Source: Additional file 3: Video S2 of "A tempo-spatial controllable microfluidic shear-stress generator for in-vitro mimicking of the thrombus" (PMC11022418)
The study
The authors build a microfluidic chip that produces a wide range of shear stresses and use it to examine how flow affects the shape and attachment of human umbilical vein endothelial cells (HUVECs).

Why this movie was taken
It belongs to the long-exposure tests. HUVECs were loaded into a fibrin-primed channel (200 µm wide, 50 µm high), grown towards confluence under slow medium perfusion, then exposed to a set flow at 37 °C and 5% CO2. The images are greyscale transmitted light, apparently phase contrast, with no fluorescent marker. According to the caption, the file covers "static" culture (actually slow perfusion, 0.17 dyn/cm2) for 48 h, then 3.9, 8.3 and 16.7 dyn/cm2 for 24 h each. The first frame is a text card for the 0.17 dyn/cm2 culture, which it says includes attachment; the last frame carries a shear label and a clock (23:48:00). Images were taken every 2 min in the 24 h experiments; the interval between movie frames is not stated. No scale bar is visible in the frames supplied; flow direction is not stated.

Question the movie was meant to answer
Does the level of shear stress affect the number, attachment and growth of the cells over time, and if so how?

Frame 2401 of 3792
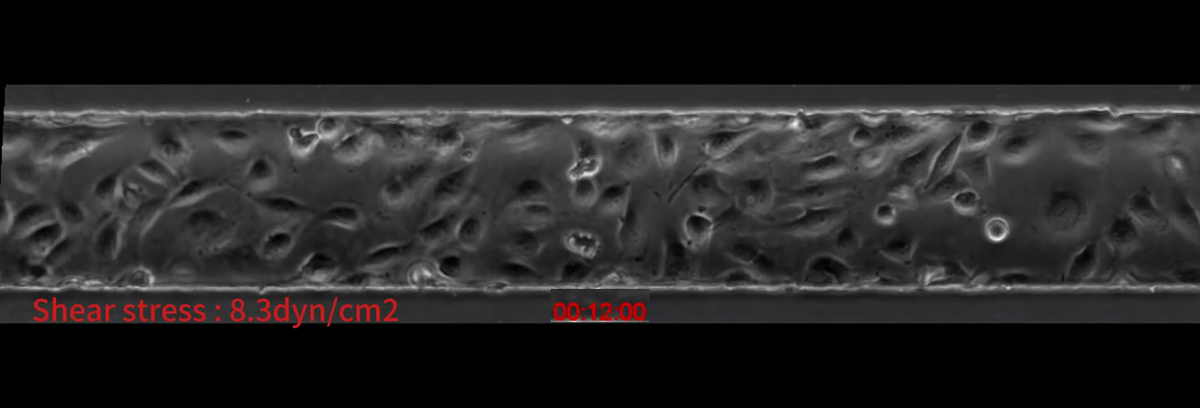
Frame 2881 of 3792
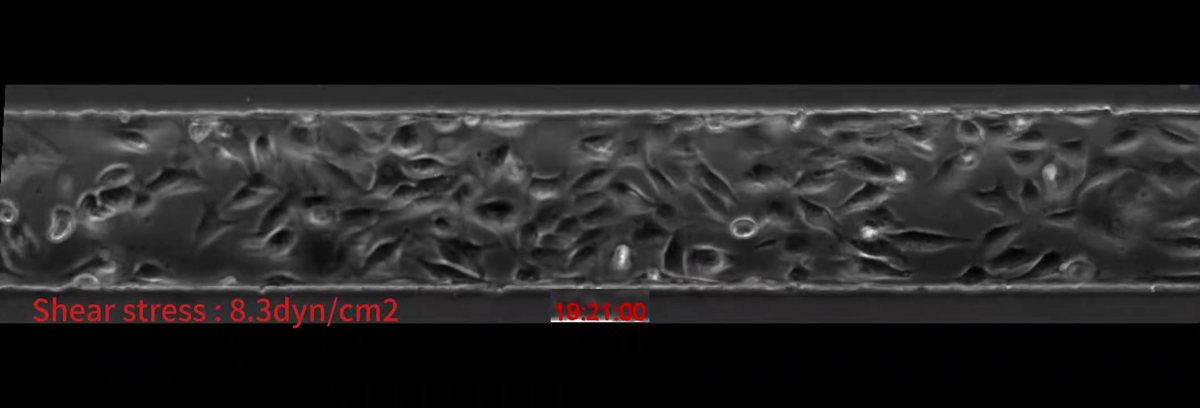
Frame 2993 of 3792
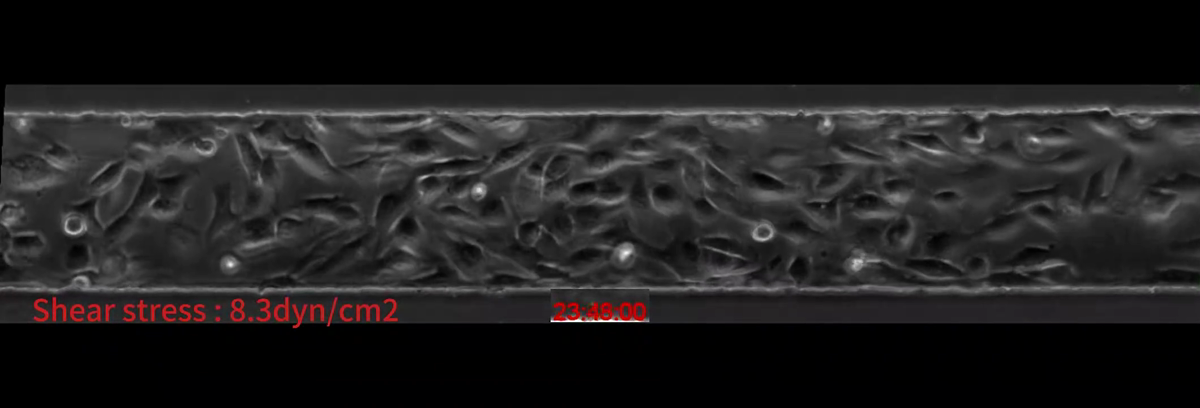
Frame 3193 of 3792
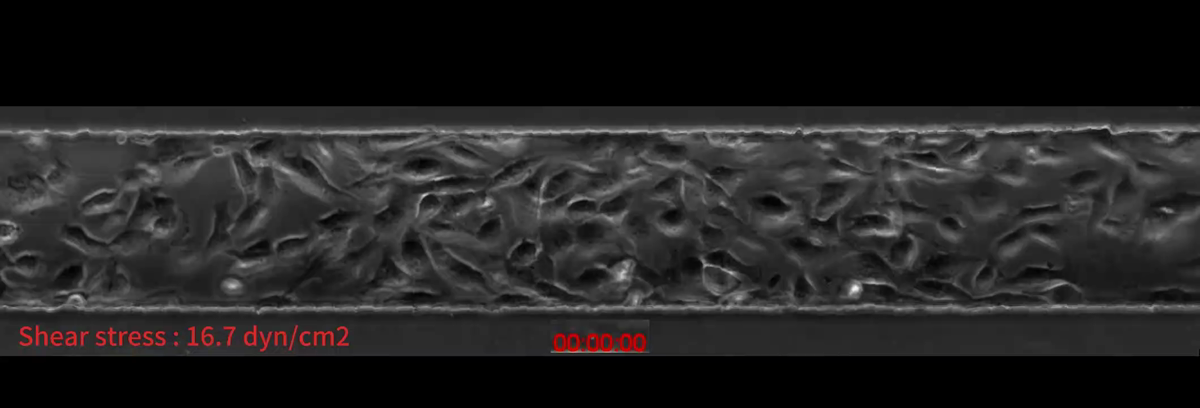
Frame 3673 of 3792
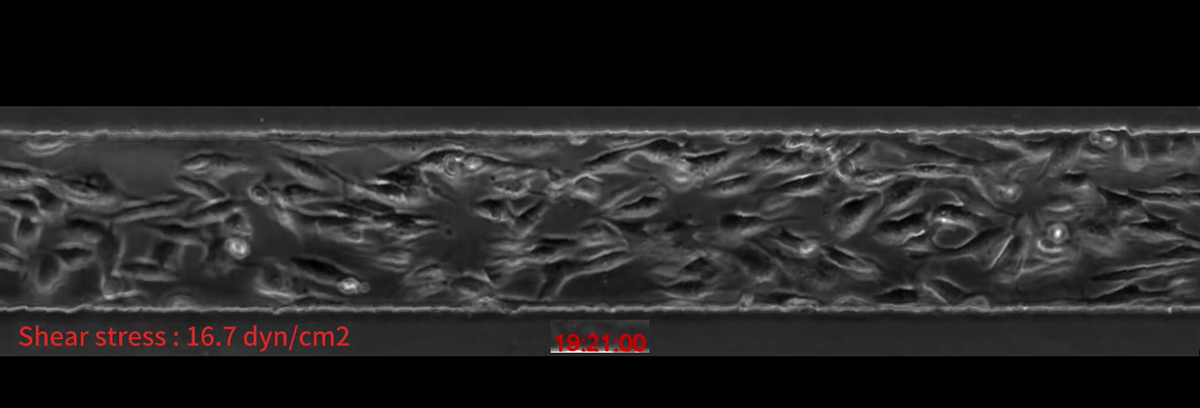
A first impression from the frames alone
The layer creeps along the channel, perhaps into a sparser end rather than only along the flow. Seen: earlier notes measured a net creep toward the same end, about 3 µm/h at 8.3 and 4 µm/h at 16.7, absent at 0.17 and 3.9. One end stays visibly sparser through 8.3 (frames 2401, 2703, 2993) and holds more spindles at 16.7 (frames 3568-3673). Known: flow can polarise endothelial migration, and density gradients or free edges also drive collective migration. Inference: the 3.9 layer was crowded throughout, so the apparent shear threshold for creep could really be a density threshold. Flow direction is not stated, so the two drivers are not separated.

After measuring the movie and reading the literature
Cell layer creeps along channel, crowded or sparse
In one field followed through two stronger flows, vessel-lining cells drifted steadily along the channel at about 4 µm per hour, in crowded and sparse places alike; the cause is untested, because the movie does not state the flow direction and has no flow reversal or no-flow control.

What cannot be answered comes first: the movie does not state flow direction, and there is no reversal, no-flow control or replicate field. The 8.3 and 16.7 parts are one field with the same cells, so the firm result concerns one cell layer.

That layer does creep. Block matching that recovers known shifts and reverses with time gives 4.1 µm/h at 8.3 dyn/cm2 and 4.2 at 16.7, rightward in 36 of 36 blocks each, while texture outside the channel stays still.

The stated absence at lower flow is wrong. At 0.17 the layer also moved right, at 2.5 µm/h, slowing to about 1.1 as it filled. At 3.9 the image slid left by about 20 px, and after correction the layer still moved left at 1.75 µm/h. There is thus no clean shear threshold for a density threshold to imitate.

Nor does local density steer the cells. If they were filling empty ground, they should leave the dense middle in both directions; all 13 columns moved right in both parts. At 8.3 the speed was 4.15 µm/h where density rises to the right and 4.13 where it falls. The fitted dependence on density gradient is indistinguishable from zero, though its interval is wide. One measurement leans the other way: drift increases toward the right, by 1.0 and 2.1 µm/h per mm, so a pull from beyond the 1.35 mm field stays possible.

Flow-biased migration is the most likely cause for this layer, at about 60%. Loose rounded cells move the same way at 16.7 (58 right, 6 left) and less clearly at 8.3 (41/19), but the largest steps at 8.3 show no direction (5/6), and at 0.17 and 3.9 they are uninformative. In Video S1 cells bow rightward on left-anchored tethers; carrying that direction over to Video S2 is inference. Doubling shear gave a small first rise (4.11 to 4.52 µm/h) and then a fall to 3.38, which argues against passive sliding but is confounded with time. The leftward drift at 3.9 is unexplained: reversed mounting or spontaneous drift.

The source paper reports number, adhesion and shape; no velocity was found in the text read, Figs 1, 5, 6 and 7, or the supplement text. HUVEC migration with flow is known (PMC5157135), and a similar monolayer moved against flow (PMC10070331). What remains is a modest case: in one layer, drift not measurably tied to local density. Reversing flow at uniform density, with a no-flow control, would decide it.

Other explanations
1) Migration into sparser ground within the field: about 5%. Needs divergence to both sides and a gradient dependence; neither seen, but the gradient CIs are wide and 16.7 is slightly faster where density falls to the right (4.67 vs 4.25).
2) A density gradient or free edge beyond the 1.35 mm field: about 15%. Cannot be run; the rightward increase in speed is in its favour.
3) Spontaneous collective drift of one confined culture: about 15% at 8.3/16.7; at 0.17 and 3.9 it is as good as flow bias.
4) Passive sliding under shear: under 5%. No lasting rise at doubled shear in the same cells: 4.11 µm/h in the last 6 h of 8.3, 4.52 in the first 6 h of 16.7, 3.38 in the last 6 h. The small first rise counts for it; the later fall counts against it; time and shear are confounded.
5) Stage drift: excluded at 0.17, 8.3, 16.7; real at 3.9 and subtracted.
6) A density threshold posing as a shear threshold: the premise fails because drift is present in all 4 segments. At 3.9 the denser third drifted faster (-2.46 vs -0.86), confounded with position. For it in part: at 0.17 the sparse third was faster (2.80 vs 2.06) and drift fell as the layer filled, so crowding may slow the creep there.

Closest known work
Nearest: PMC5157135 (opened): HUVECs on a flat chamber under flow migrated in the flow direction, > 500 µm in 24 h. Same: persistent downstream migration by live imaging. Differs: a monolayer with a leading edge and free space; here a filled 200 µm channel at about 4 µm/h with unstated flow direction.
PMC7105450 (opened): model of those data, random walk biased along flow; cites that flow sets direction, not speed.
PMC10070331 (opened): PIV of phase-contrast HUVEC monolayers at 7.2 dyn/cm2 for 6 h; motion mainly AGAINST flow, strongest early. Same method and similar shear; sign opposite to my inference.
PMC5543552 (opened): brain endothelium at 0, 4, 12 dyn/cm2 with directionality plotted; cites HUVEC displacements of 200-500 µm in 40 h.
Search abstracts only: PMC3798183, PMC4798962, PMC13731646 (polarity or migration against flow).
Left as new: only that, in one layer, the drift did not depend measurably on local density.

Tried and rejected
Two analysis runs gave no output. Strip registration at 3.9 was unreliable (-12 to -67 px by strip) and was replaced by wall dots and dust, most near -20 px; several automatic trackers disagreed (-11 to -114 px), the extreme ones probably jumping to cells on the wall. Wall strips touching cells at 16.7 read about 20 px while the strip outside read 0.5 px. A first dust position was wrong. Loose cells as a flow marker: clear only at 16.7. Coverage is a texture proxy normalised within each segment, so it cannot compare density between segments.

